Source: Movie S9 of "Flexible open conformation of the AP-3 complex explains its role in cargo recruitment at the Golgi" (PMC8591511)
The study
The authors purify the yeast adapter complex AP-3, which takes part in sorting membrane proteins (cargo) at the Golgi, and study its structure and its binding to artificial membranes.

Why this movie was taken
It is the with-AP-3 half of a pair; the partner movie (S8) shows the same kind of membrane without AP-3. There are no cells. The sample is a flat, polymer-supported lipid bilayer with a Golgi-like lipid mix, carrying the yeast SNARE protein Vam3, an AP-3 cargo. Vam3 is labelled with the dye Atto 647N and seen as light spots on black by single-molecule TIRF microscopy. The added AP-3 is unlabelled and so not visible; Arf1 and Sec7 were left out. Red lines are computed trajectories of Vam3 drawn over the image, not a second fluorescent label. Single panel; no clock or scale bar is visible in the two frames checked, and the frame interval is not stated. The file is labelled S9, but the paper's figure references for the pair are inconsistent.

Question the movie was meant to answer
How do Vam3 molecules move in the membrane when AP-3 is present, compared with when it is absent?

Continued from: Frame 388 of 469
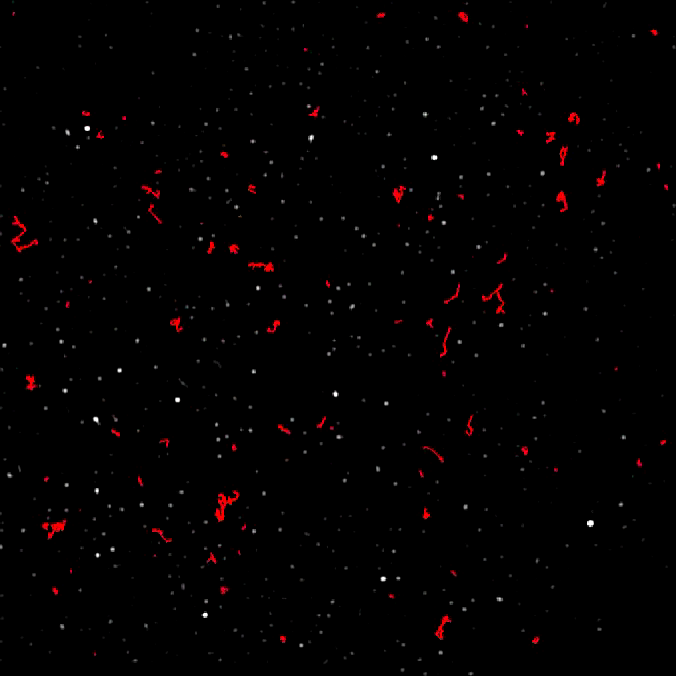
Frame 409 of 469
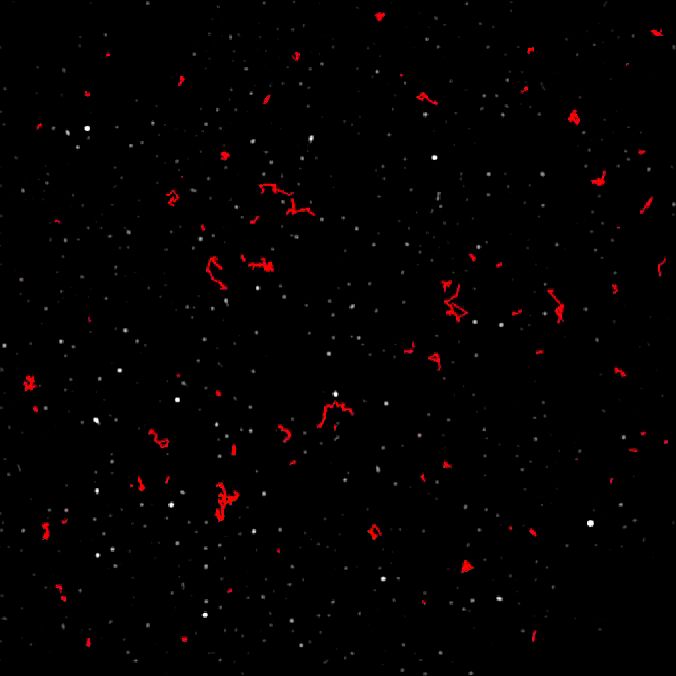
Vam3 left of centre remains local after its straight run, but not held at one point. From 388 to 397 its knot hardly changes; then short side arms appear by 400 and 406, including along the old thin leg. If this is one molecule, it revisits ground it covered before, which is slow local wandering rather than a fixed anchor. AP-3 drag and repeated support contact remain indistinguishable. Far left and at upper right, other molecules fill in small patches without freezing.

Near the centre, one Vam3 lengthens its path progressively from 391, curves beneath a bright fixed spot by 402 and continues beyond it by 409. It comes no closer than about two spot widths, a long way on the scale of a protein complex. The passage therefore shows that membrane near the spot is fluid, but does not test whether the spot can capture Vam3.

Right of centre, a path that was a small patch at 395 draws out a long leg by 399 to 402 with no visible path meeting it, then is lost by 409. Release is possible, but the patch was too brief to exclude chance.

Above and left of centre, a dense patch seems to sprout an arm, yet by 409 the patch vanishes while the arm survives, so these were overlapping molecules.

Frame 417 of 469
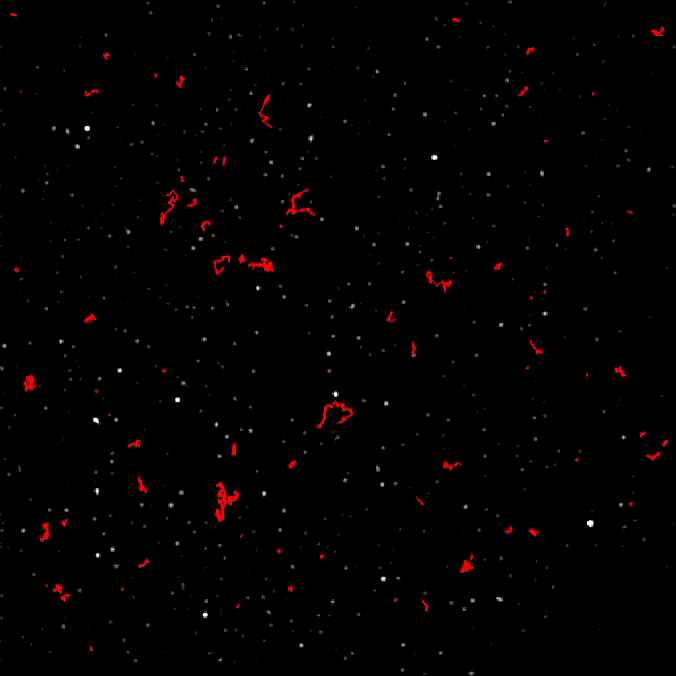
Vam3 right of centre shifts from local to wider movement, then slows again. Its small branched patch widens slightly by 411, holds still through 413, then jumps outward in the single step to 414 and makes a tight hook at the leg's far end by 416, gaining little by 417. No visible path meets the patch as the leg forms, and no spot was visible at the landing place beforehand. That argues against a switch to a stationary neighbour, though not to a passing molecule. Brief release from AP-3 or the support, then recapture, is possible, but the patch had lasted only about ten frames and chance steps could look the same. The larger zigzag beside it vanishes by 412 while the patch stays, so those were separate molecules.

Near the centre, the Vam3 that passed the bright fixed spot doubles back below it by 417, as undirected diffusion predicts. At upper left, a compact zigzag gains a long leg by 412, then little more.

Left of centre, the knot after the straight run hardly changes, and the far-left patch also stays local. Two upper-right patches end by 412 and 413 without widening first, so bleaching or lost tracking is as likely as release.

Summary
Vam3 spans the bilayer through one anchor and should diffuse thermally unless something adds drag or holds it. AP-3, which recognises Vam3's acidic dileucine signal, could do so by binding cargo and lipids, even without Arf1. At frame 1, Vam3 lies scattered as about 800 mostly dim spots. Throughout, most spots stay put while some 60 to 80 tracked paths at a time show a mobile minority, with no common direction of travel. Some Vam3 molecules slowly retrace small areas, such as the looped patch right of centre from about 166 to 317 and a far-left patch from 323 to the end. Others take long steps nearby, as near the centre at 195–199 and 391–409. The brightest spots are mostly fixed and some dim partially, so they are probably clusters. Spots fall to about 310 by frame 469, probably mostly by bleaching. Several apparent captures or escapes proved to be overlapping molecules. The same mixture continues to the end.

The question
With AP-3 present, Vam3 is fixed, slow and local, or wandering freely. The AP-3-free partner movie shows that the fixed spots are not special: a similar share of untracked spots stays put there. The tracked molecules do differ. Fifteen frames after a path starts, its median extent is about 10 to 13 image pixels with AP-3 and 18 to 21 without; about 30 to 50% of paths stay under 10 pixels with AP-3, against 15 to 21% without. The difference holds in early, middle and late parts. So mobile Vam3 explores less membrane when AP-3 is present, as extra drag or brief holding by AP-3 would predict, but it is not uniformly immobilised. This is one movie of each kind. Partner paths also last longer and its spots bleach more slowly, and identical tracking, scale and frame interval are assumed. AP-3 is invisible, so the comparison supports an effect of adding it but does not show which molecules are bound.

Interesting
1. Some Vam3 may switch mobility. Right of centre, patches draw out legs at 354–361 and 413–416, and the second then slows again. This could be AP-3 release and rebinding. Confidence is low: the second leg is a single step, and other candidates, including two at 80–105, proved to be meetings of separate molecules. Two-colour imaging with labelled AP-3 and a dileucine-mutant Vam3 would test it.

2. Many slow Vam3 molecules creep instead of stopping, as at 142–168. That could mean a mobile Vam3-AP-3-lipid complex; the companion two-colour movie marks some Vam3 and AP-3 travelling together. AP-3 is also reported to be non-oligomeric in solution yet to form slowly moving aggregates on bilayers with cargo (PMC8801477), so larger assemblies may be slower still. I am fairly sure of the creeping but unsure of the cause. Varying AP-3 concentration, and comparing drag with complex size, would help.

3. A fixed spot near the centre brightens several-fold in one frame at 221, falls to about a third from 313 to 319, and recovers fully at 320. Such abrupt, reversible steps suggest an arriving multi-dye particle or blinking dyes, not steady growth of an AP-3-Vam3 cluster. Confidence is high for the steps, low for their cause. A molecule passing at 402–409 stays about two spot widths away, so it does not test trapping. Counting bleaching steps, and photobleaching then watching recovery, would test whether fixed clusters exchange Vam3.

